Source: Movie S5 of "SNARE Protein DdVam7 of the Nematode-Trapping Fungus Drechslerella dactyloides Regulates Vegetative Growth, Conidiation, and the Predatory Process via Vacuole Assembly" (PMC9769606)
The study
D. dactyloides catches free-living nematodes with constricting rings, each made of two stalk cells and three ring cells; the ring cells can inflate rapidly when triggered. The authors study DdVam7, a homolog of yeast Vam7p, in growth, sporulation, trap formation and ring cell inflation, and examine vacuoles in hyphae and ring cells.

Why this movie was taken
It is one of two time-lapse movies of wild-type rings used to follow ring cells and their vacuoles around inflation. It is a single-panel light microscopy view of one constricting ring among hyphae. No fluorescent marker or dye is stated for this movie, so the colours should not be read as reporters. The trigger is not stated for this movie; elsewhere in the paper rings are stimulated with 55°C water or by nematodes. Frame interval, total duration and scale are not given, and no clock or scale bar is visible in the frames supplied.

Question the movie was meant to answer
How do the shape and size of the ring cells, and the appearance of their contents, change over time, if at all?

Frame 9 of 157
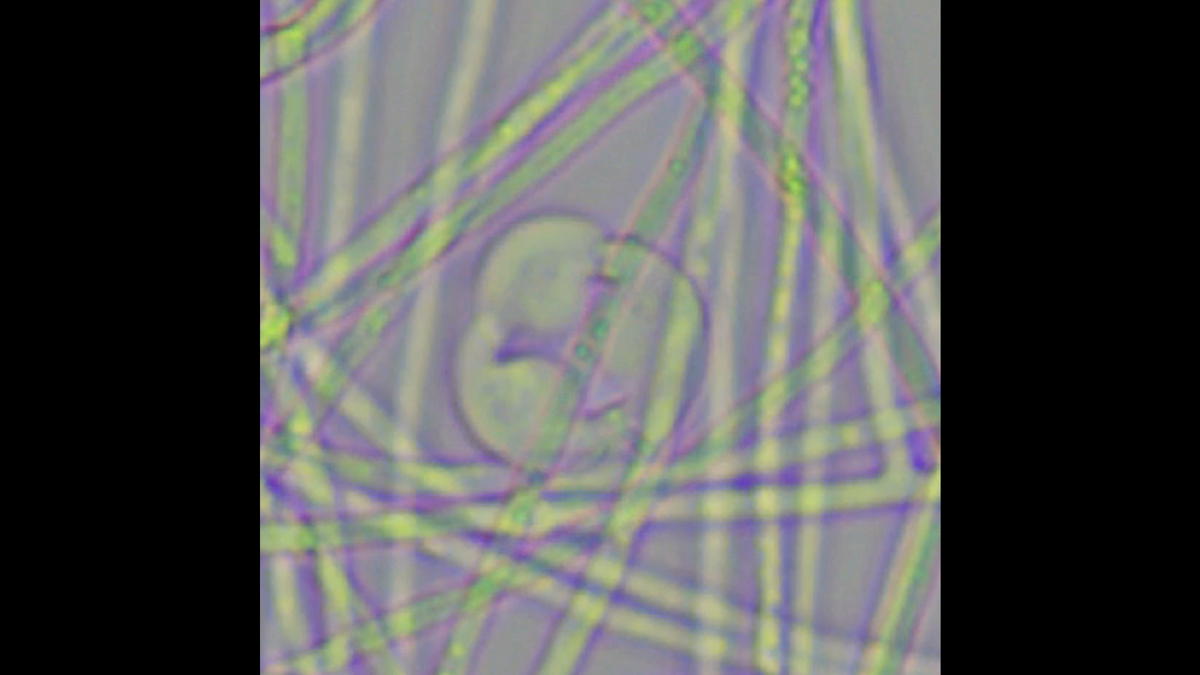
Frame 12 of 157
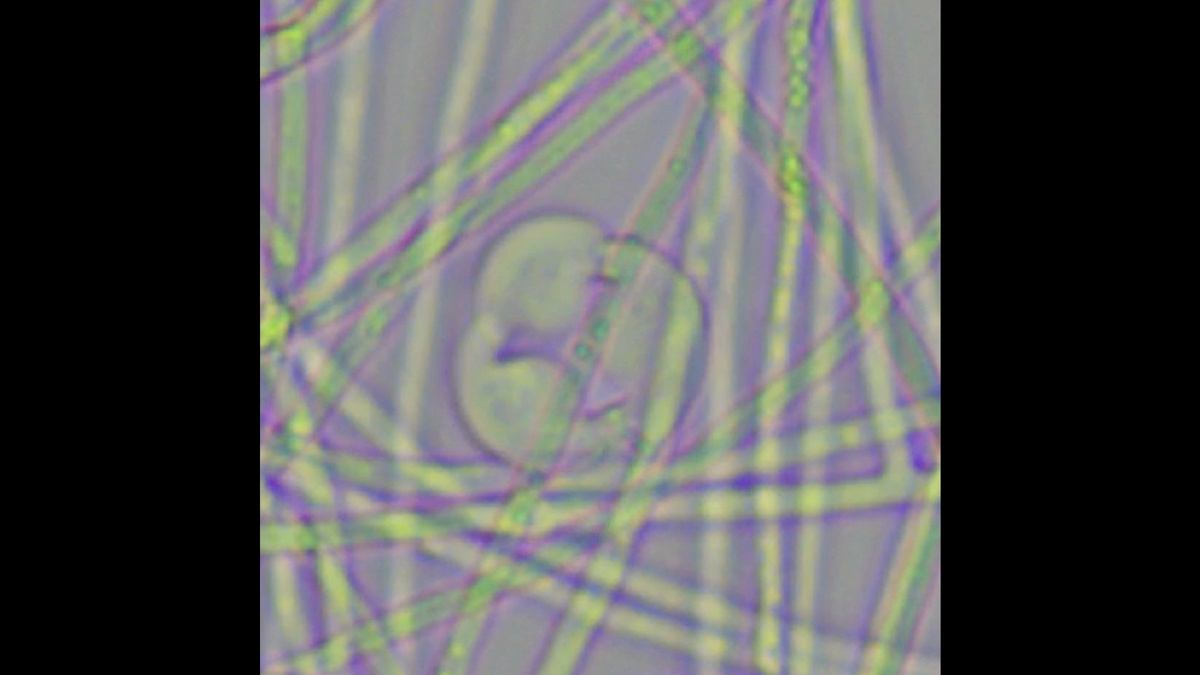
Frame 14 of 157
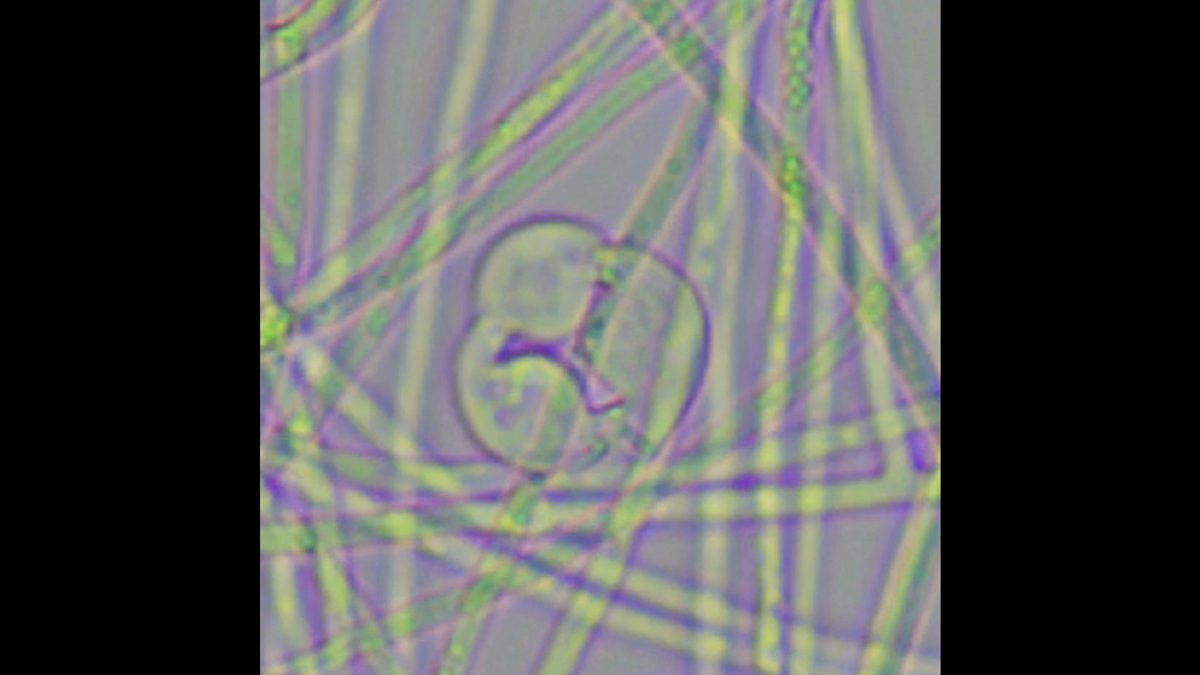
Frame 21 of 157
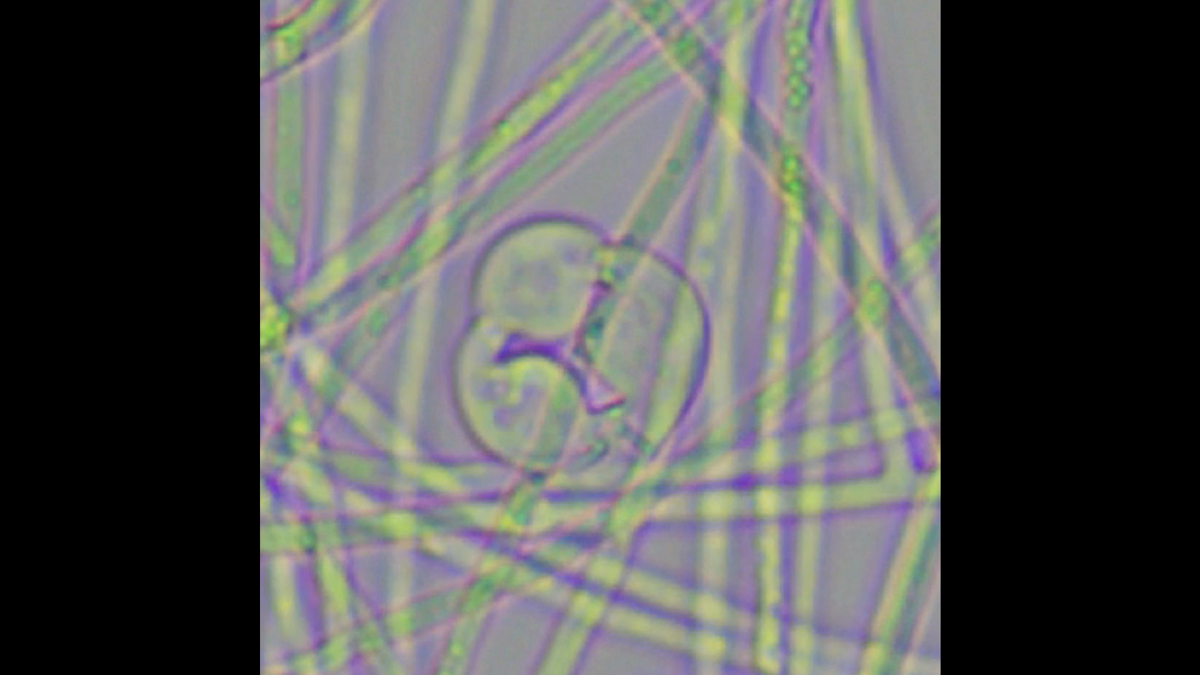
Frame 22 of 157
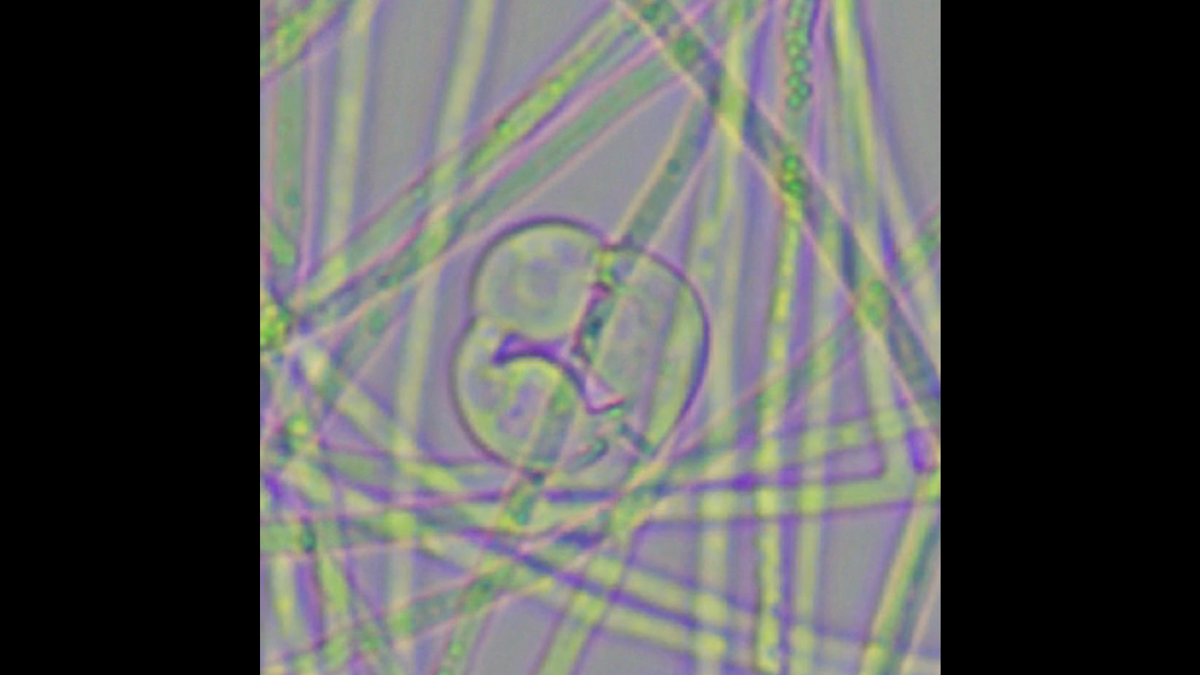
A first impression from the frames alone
The cell swells first and subdivides later: large compartments emerge at constant cell size. Seen: the third cell is already at full size when swelling is first captured, yet its mid-region looks nearly even until about frames 29-50. Rounded pale compartments then sharpen through frames 58-91 while its wall and the lumen gap barely move. From frame 29 the neighbouring hyphae change much less than this cell does. Inference: water may first enter and dilute the cytoplasm, and later be sorted into vacuoles, so that the cytoplasm re-concentrates into denser seams. Vacuole enlargement would then follow inflation rather than drive it. Residual focus drift and unresolved early vacuoles are the main alternatives, and no dye confirms that the compartments are vacuoles.

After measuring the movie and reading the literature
Trap cells swell first, clear vacuoles appear later
In both filmed fungal traps the cells are already swollen in the first image after closure, while large, clear, vacuole-like compartments appear only later, a sequence that the source paper itself reports and pictures.

Some tests this finding needs cannot be run here. The movies have no vacuole dye, no depth series of a fired ring and no certain clock, so where the water goes and what drives swelling remain untested.

What can be seen is an order of events. The ring is open in frame 8 and closed in frame 9. Swollen cells precede clear, large compartments in 2 of 2 wild-type rings filmed face-on. In Movie S4, 3 of 3 cells stay mottled to about frame 31 and then each gains one large round vacuole, at frames 34, 42 and 50-55. Movies S1-S3 do not resolve cell contents.

The stated cell is the third cell of S5. Its interior texture nearly doubles from frame 29 to 156 while hyphae change by 0 to 7%. Blurring the final image does not recreate frames 29-35 (correlation 0.38-0.39), so real rearrangement is likely by about frame 50; afterwards sharpening explains more (0.66 at frame 50).

Several measurements narrow the claim. The ring slides about 3 pixels against a still background, so stable hyphae do not prove that the ring stayed in focus. The apparent inward movement of the wall is that slide, not shrinkage; ring width is unchanged. The two other S5 cells show compartments earlier, by frames 14-29, and blurred late images match them fairly well (0.71-0.76). The clear delay thus rests on 1 of 3 cells in S5. In S4 the outline is not constant: the right cell's wall moves outward 5-11 pixels as the large vacuoles form. 'Constant size' therefore holds for one cell only.

The simplest explanation is merging or sorting of existing vacuoles after the snap. Neutral red shows many small vacuoles in an unfired wild-type ring and one large one per cell after heat, and partly inflated cells contain irregular spheroids. That the pale compartments here are vacuoles is an inference. Dilution of cytoplasm is not needed.

The paper already reports this. It says vacuole assembly follows inflation and takes about 2.5 s, and Fig. 4E shows this very ring smooth at 2.25 s and divided at 2.5 s. Inflated mutant cells lack large vacuoles (Fig. 3E). A reviewer raised the latency; the authors conceded that the role of fusion could not be determined, yet they and PMC10651832 favour vacuoles as the driver.

Verdict: observation partly confirmed, timing supported in two rings, cause untested, and already in the source paper.

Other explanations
1. Focus or settling of the ring itself. For: the ring slides about 3 px independently of the background, and blurred late frames match cells A and B well. Against: third cell at f29-35 is not matched by blur (r 0.38-0.39), and S4 goes from mottled to single large vacuoles. Gaussian blur is only a stand-in for true defocus. About 0.12 as main cause in S5; a likely contributor.
2. Water first dilutes cytoplasm, then is sorted into vacuoles (first reader). For: smooth interior, then denser seams, in one cell. Against: vacuoles exist before firing, so water may enter unresolved vacuoles directly. Never measured. About 0.08.
3. Vacuole enlargement drives swelling (authors; PMC10651832). Against: the single large vacuole comes after closure in 2 of 2 rings. For: small vacuoles may gain volume during the unseen snap, and in S4 the right cell's outline moves outward as its vacuole forms. Not excluded.
4. Heat or osmotic damage with coagulation. The apparent shrinkage once counted for it proved to be ring displacement. About 0.05.

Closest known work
PMC9769606 (source, opened) is nearest: same ring, same order, called vacuole assembly after inflation. Left as new here are only the measurements of texture, ring displacement and outline, and the untested dilution idea. PMC10651832 (opened): same fungus, inflation in 0.1-1 s, large vacuoles in inflated cells, partial inflation in 1% NaCl at 55 C; suggests vacuole morphogenesis is the primary driver, with no vacuole time course in the passages read. PMC10607529 (keyword reading): nothing on this timing. Four searches found nothing closer.

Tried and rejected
Shrinkage of the third cell by about 3%: rejected, because the ring moves as a body and its width is unchanged. Stable hyphae as proof of stable focus: withdrawn, because the ring moves independently. Constant outline in S4: rejected. Background drift as cause: rejected. Automatic S4 top-wall radius jumped between two edges and was discarded. Interior texture in S4 boxes was not used, since one large vacuole gives low texture. Pre-closure texture not compared, since the box lies mostly over the lumen. Numerical matching of Fig. 4E was not possible: no figure file in the sandbox.

